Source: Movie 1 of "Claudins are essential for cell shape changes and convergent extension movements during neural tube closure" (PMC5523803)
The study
The authors culture chick embryos outside the egg from the neural plate stage (HH4) and add C-CPE, the non-toxic claudin-binding part of a Clostridium perfringens toxin, fused to GST. C-CPE binds a subset of claudins (tight junction proteins) and can pull them out of junctions. GST alone is the control. They ask what these claudins do while the neural tube forms.

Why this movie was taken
It is a check on the general condition and viability of treated embryos. It shows a live C-CPE-treated chick embryo after 20 h of culture by the Cornish pasty method. There is no fluorescent marker; it looks like an ordinary colour view through a dissecting microscope. The caption says the embryo is at "left", which may refer to a separate still image placed beside the movie; the frames show one view with no labels. The C-CPE dose, frame interval, playback speed and scale are not given for this movie, and no control is shown in it.

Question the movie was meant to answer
After 20 h in C-CPE, is the embryo alive, as judged by whether there is any heart activity?

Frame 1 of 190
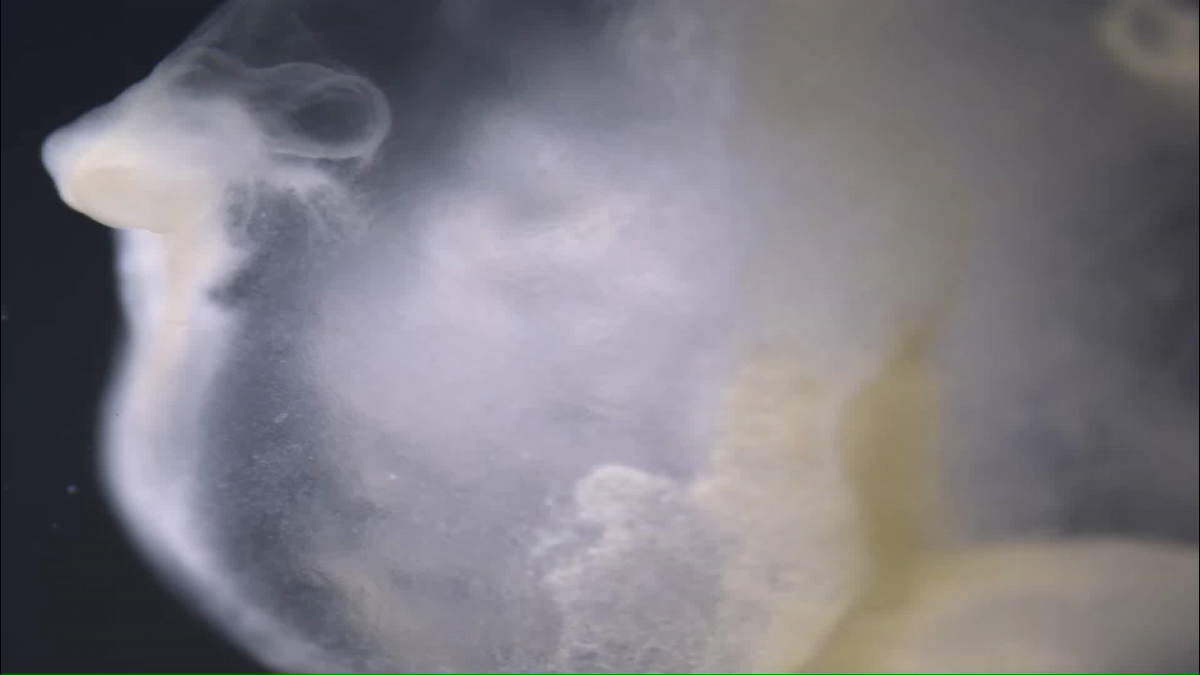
This is a chick embryo in Cornish pasty culture, in which the blastoderm is folded along the midline and its cut edges seal. The body axis therefore lies along the fold, with the extraembryonic membranes forming a sac on its ventral side. Here the dense embryonic tissue follows one margin, with a bulky head end narrowing into a curved trunk, beside translucent membrane and yolk-tinged tissue.

From HH4, 20 h normally takes an embryo through neural folding and fusion of the paired heart primordia into a ventral tube. Its cardiomyocytes begin spontaneous, electrically coupled contractions around HH10, before effective circulation. C-CPE removes susceptible claudins from epithelial tight junctions, so the broader study asks how neural folding depends on them; this movie asks only whether the treated embryo is alive.

The head and trunk are continuous, without gross disintegration, so the tissue has kept its organisation. The broad, creamy head tissue tapers into a midline stripe, probably neural tissue, but I cannot tell whether the tube is closed. The heart should lie ventral to the hindbrain, and the thin-walled loop that bulges from the head toward the membranes, a pale wall around a darker core, is the best candidate for a bent heart tube, though pericardial wall or a membrane blister could look similar. The ragged strands below it could be inflow veins or yolk-sac tissue. Viability is still open: one frame cannot reveal a beat, which would appear as repeated, local wall movement.

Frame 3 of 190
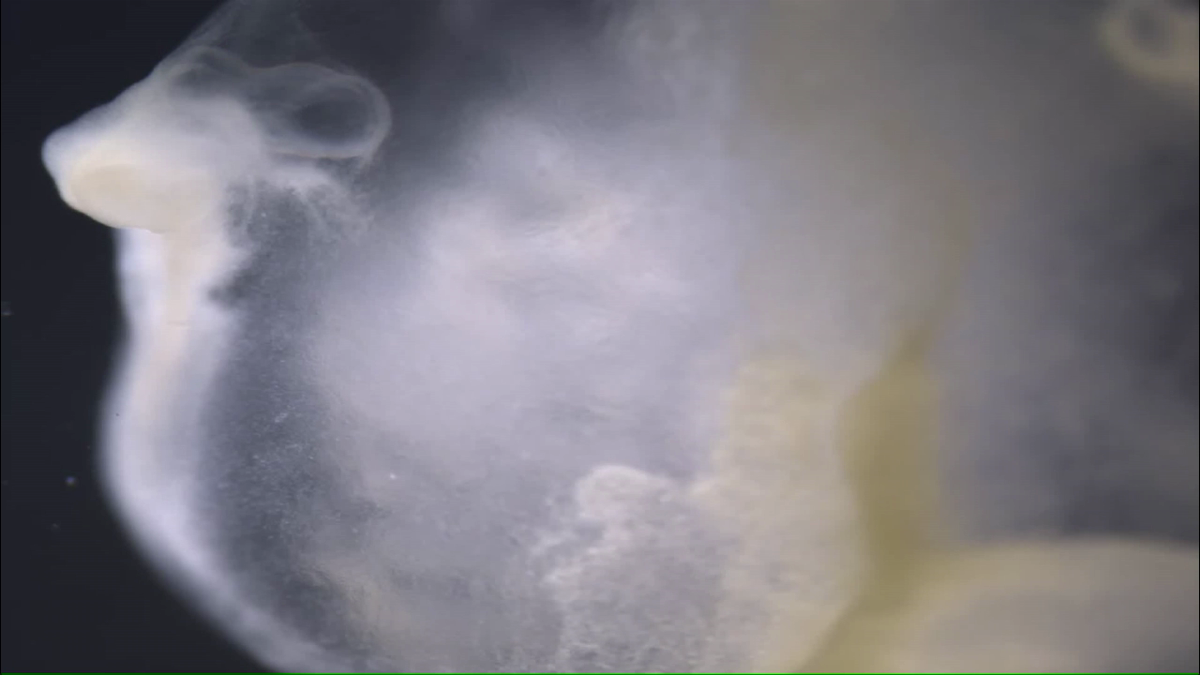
The loop beside the head narrows between frames 1 and 3, which may be the first sign of a contracting heart. Its two outer walls move toward each other by about 2% of its width, the wall toward the head shifts into the loop, and the edges become softer, while the trunk and the membranes keep their places.

Opposed movement of facing walls is what a shortening sleeve of myocardium would produce; a stage shift would carry both walls the same way and take the trunk with them. The softer edges could mean that the wall was caught in motion. One step cannot show a beat, however, because fluid pressure or a tilt of the loop could also bring its walls closer. A return to the wide shape, and then repetition, would separate muscle from those causes. The time between the two views is not stated, so the speed of narrowing is unknown.

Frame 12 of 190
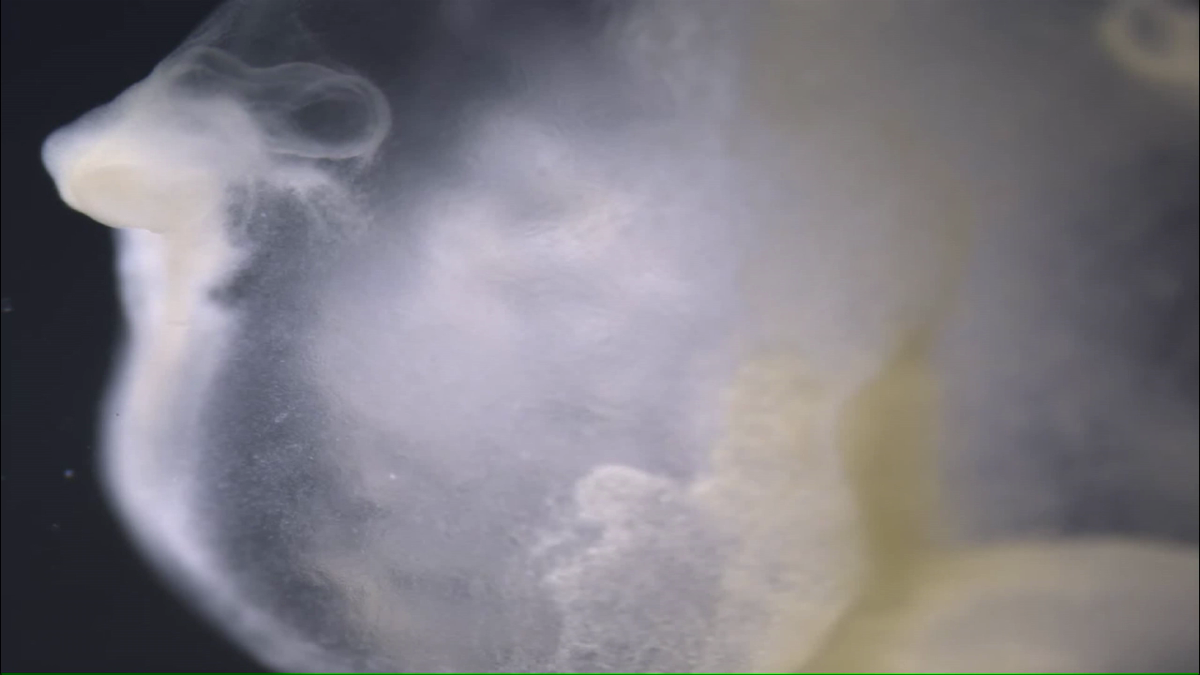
The loop beside the head has widened again, completing one narrowing and return, as a beating heart tube would. It stays narrow through frame 11. At frame 12 its facing walls are back apart, the wall toward the head has moved out of the cavity and the outlines are crisp again, much as at frame 1.

The unchanged stretch is not a true resting period. New views of the embryo arrive only about every tenth frame and are held between, since even the specks drifting in the medium advance in one jump at frame 12. The heart is therefore seen as sparse snapshots, and onset, speed and duration of a contraction cannot be read from them.

The wide, crisp shape is probably the relaxed tube: calcium has been cleared from the myocardium and the stretched wall has sprung back. In early chick hearts the elastic cardiac jelly is thought to help this reopening (PMC6463132). The specks move steadily one way while the walls go in and come back, so passive drift is a poor explanation.

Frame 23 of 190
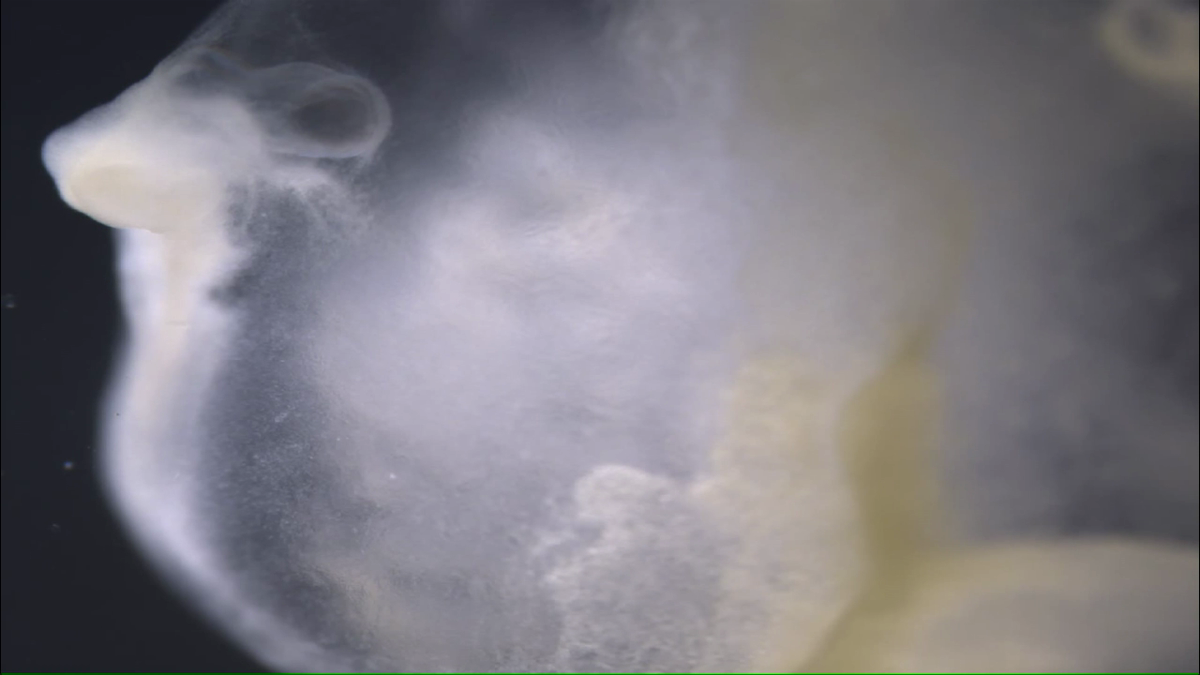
The loop beside the head narrows a second time at frame 23, which makes a heartbeat the best explanation. It is wide and crisp through frame 22; then its facing outer walls move inward, the wall toward the head shifts into the loop and the edges soften, repeating the change at frame 3. The trunk and membranes do not join in.

The head is not quite still. Its tip shifts slightly toward the loop as the loop narrows, by much less than the loop wall moves, and it also did so at frame 3. A contracting tube anchored to the underside of the head would tug on it in this way, so the force probably arises in the loop.

In a young heart tube an impulse spreads through gap junctions and calcium-driven shortening draws the wall in. Both the outer wall and the edge of the dark core take part, so the loop is more likely the heart tube itself than a passive blister. Its apparent darkening is partly a colour fringe at the moving wall and says little about filling.

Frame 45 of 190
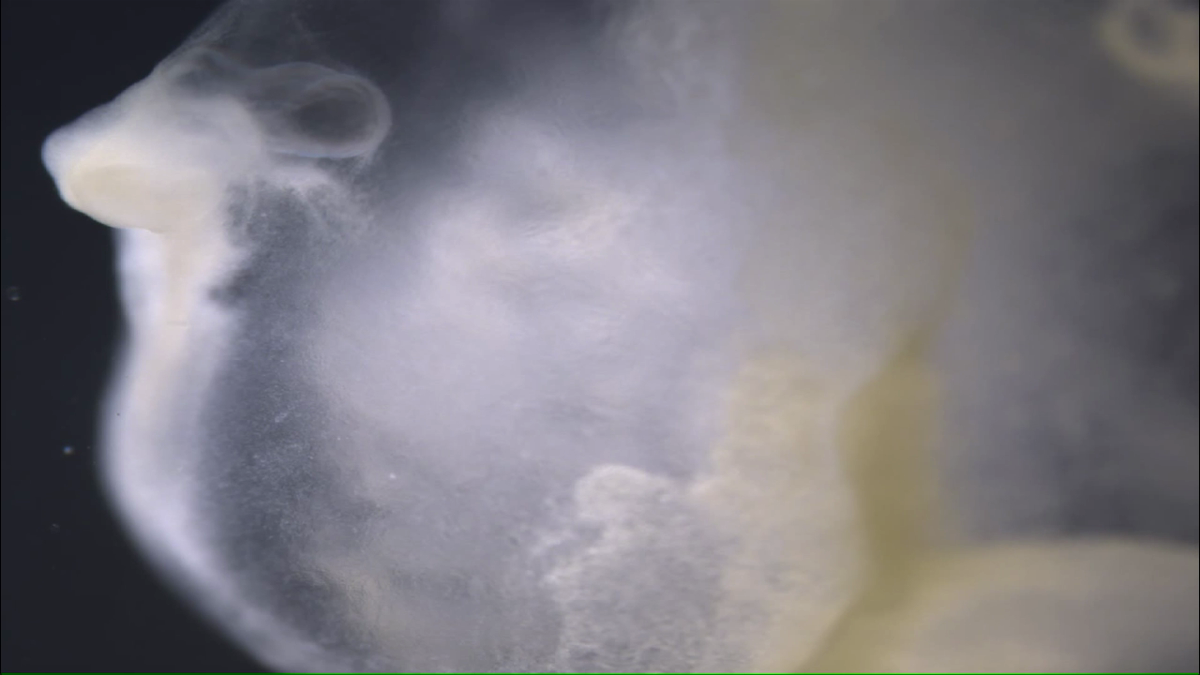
The heart region goes through a return and then a third narrowing in this interval, so the movement is clearly repeating. The loop is narrow through frame 32, wide and crisp from frame 33 to 41, and narrow and soft again from frame 42 to 45, with the wall toward the head moving out and then in with it. The trunk and membranes stay in place.

Three narrowings, each followed or preceded by the same wide shape, are what repeated contraction and relaxation would give: myocardial calcium rises and the wall shortens, then calcium is pumped back and the wall recoils. The wide shape is almost the same each time, whereas the narrow ones differ in degree. That fits a heart that returns to one resting size and is caught at different points of its contraction.

Snapshots about ten frames apart are close to half the apparent cycle, so a hold of some frames is not a measured duration of systole. No blood flow is visible in the membranes.

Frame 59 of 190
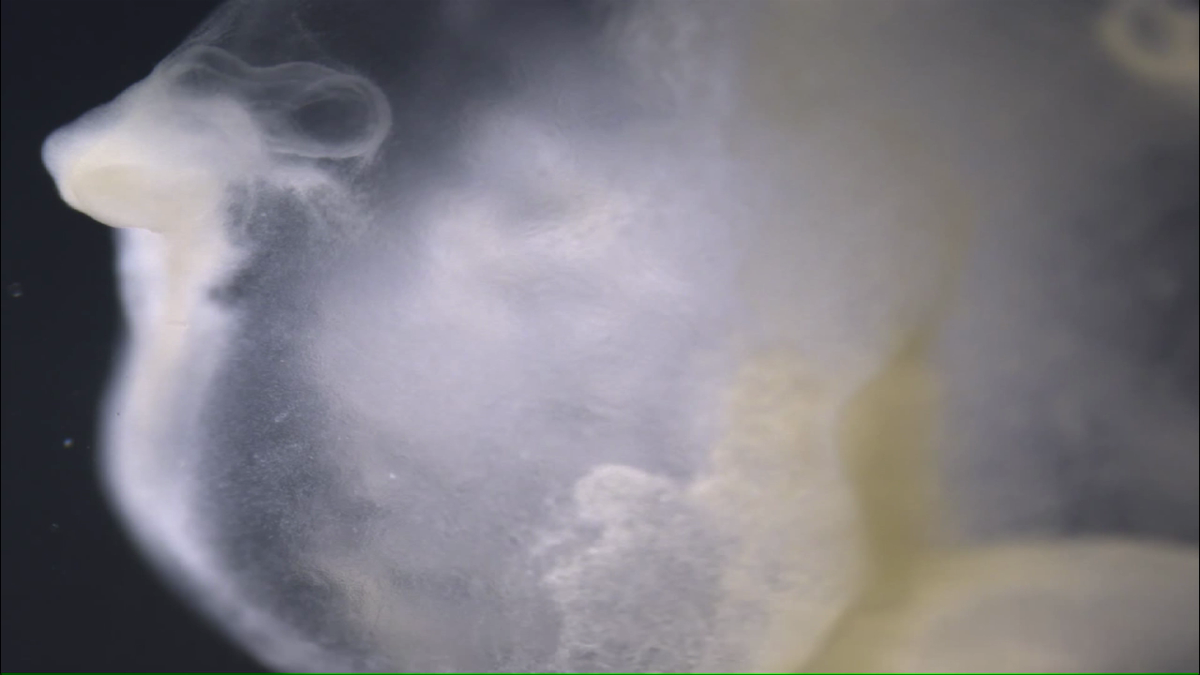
The heart relaxes at frame 53, so the treated embryo is very probably alive. The loop is still narrow through frame 52; at frame 53 its facing walls spring apart, the wall toward the head moves out and stands clear as a curved line, and the outlines are crisp, as in the earlier wide states. This shape lasts to frame 59. The head tip eases back a little, while the trunk does not move.

The wide state is better read as diastole than as contraction, because the tube is at its largest and its wall sharp, as if nearly stationary. The myocardium has then cleared its calcium and waits for the next impulse from the pacemaker cells.

Narrow states so far began at frames 3, 23 and 42, about 20 frames apart. With the heart seen only every tenth frame or so, that is a sampled pattern rather than a heart rate. The opposed wall movements mean that the tube really changes width, by about 1 to 2%, but they do not show that it pumps.

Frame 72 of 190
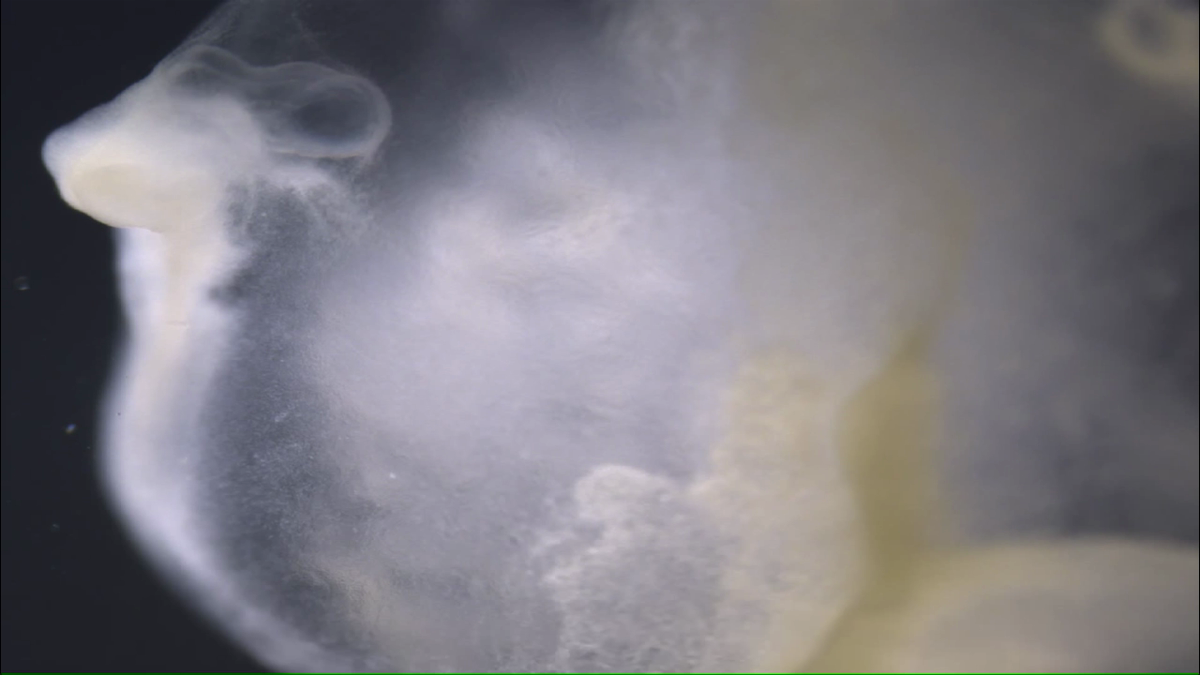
The heart contracts part by part here, as a tube with a travelling contraction would. At frame 63 the outer end of the loop is still wide and crisp, but the stretch of its wall next to the head has moved inward. At frame 72 the picture is swapped: the loop narrows strongly and its edges soften, while the stretch next to the head is back out. The trunk stays still.

The two ends of the visible tube are therefore out of step, which a tilt or shift of the whole structure would not give. In chick embryos a contraction wave travelling along the early heart tube has been seen directly (PMC9409458), carried by impulses passing between coupled cardiomyocytes. Two snapshots cannot show which way it runs here.

Repeated, organised contraction lets the embryo be called alive with good confidence. Probably C-CPE has spared this machinery, since cardiomyocytes couple through gap and adherens junctions rather than claudin-based tight junctions. A beat shows survival, but says nothing about neural tube closure or effective circulation.

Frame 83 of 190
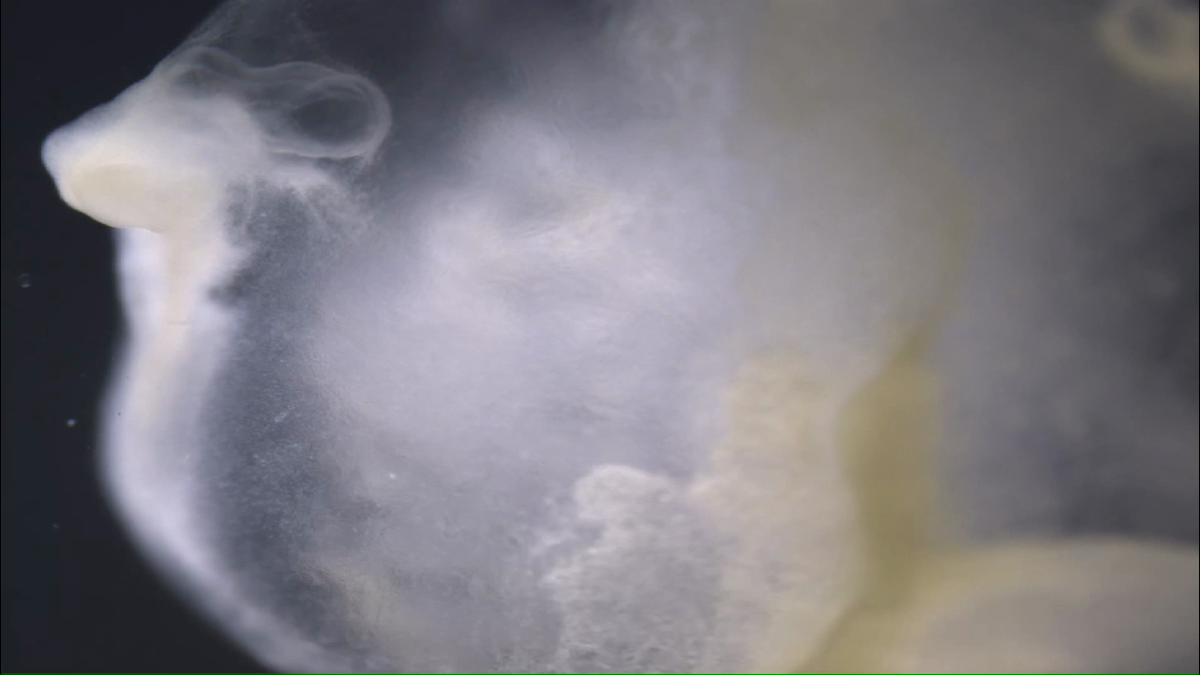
The heart relaxes at frame 83, so another cycle is complete. The loop stays narrow and soft-edged through frame 82; at frame 83 its outer walls move apart, the wall toward the head moves out and the outlines sharpen into the familiar wide shape. The stretch of wall next to the head moves the other way, inward, so the two parts of the tube remain out of step. The trunk and membranes keep their form.

Return to the same size after each narrowing suggests that the myocardium clears its calcium fully and that the wall is drawn back to a set resting shape. The stillness between frames 72 and 82 is one held view, so it is not evidence of a long pause or of slow refilling.

Narrow states have now begun at frames 3, 23, 42 and 72. The longer last gap came when two wide views followed each other, as happens when a steady rhythm is sampled at nearly, but not exactly, half its period. It need not mean a skipped beat.

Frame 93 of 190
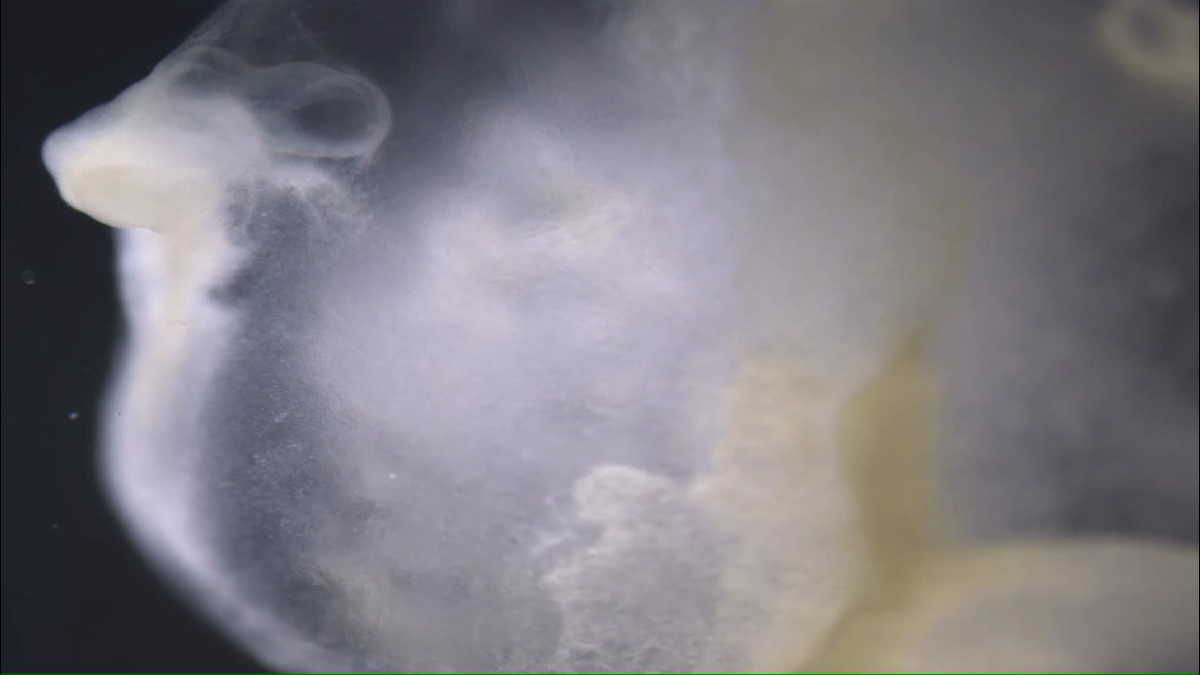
The heart contracts again at frame 93, the fifth narrowing in the sampled views. The loop is wide and crisp through frame 92; at frame 93 its outer walls move inward by about 2% of its width, the wall toward the head shifts strongly into the loop and the lower wall turns into a thicker, softer band. The head tip shifts slightly toward the loop, and the trunk stays put.

Inward movement of several walls at once fits a ring of shortening myocardium, and the thick, soft band could be wall bulging inward or simply wall blurred by its own speed. The regular return of this shape favours a dominant pacemaker group that resets after each impulse and drives coupled cells, and it weakens the idea of isolated twitching or passive fluid movement.

The interval from frame 72 is about 20 frames, like the early ones. Neither propulsion of fluid nor a normal rate can be judged without a time scale and a control.

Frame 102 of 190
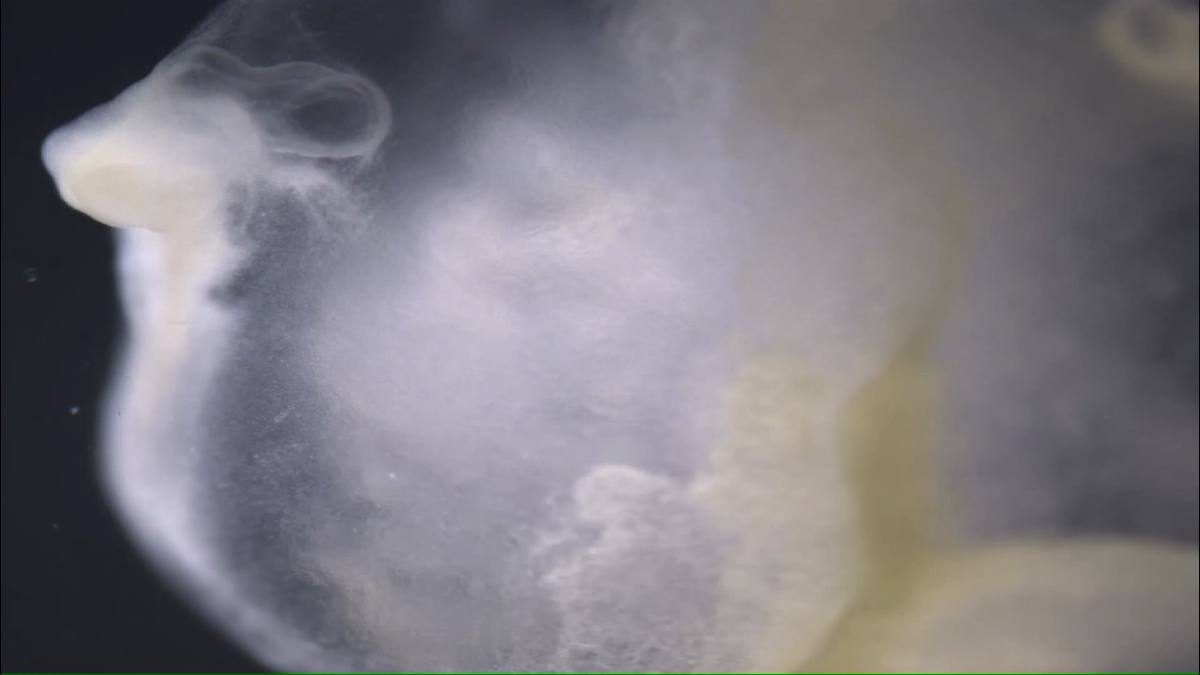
The heart relaxes at frame 102 after the contraction seen at frame 93. The loop is narrow through frame 101; at frame 102 its outer walls spring apart, its lower wall becomes a thin, sharp line and the curved wall toward the head moves back out and stands clear, as in every wide view before. The head tip settles back slightly, while the trunk does not move.

The crisp outlines suggest a wall almost at rest, as expected in diastole, when calcium has been cleared and the tube refills. The cardiac jelly between the muscle and the inner lining is thought to store elastic energy during contraction and help the tube reopen (PMC6463132), although the movie does not show that layer separately.

The change comes in one step between two snapshots, so it does not reveal how fast the wall recoiled. It does repeat the earlier sequence of narrowing and full return, which supports survival and a working relaxation mechanism in this treated heart.

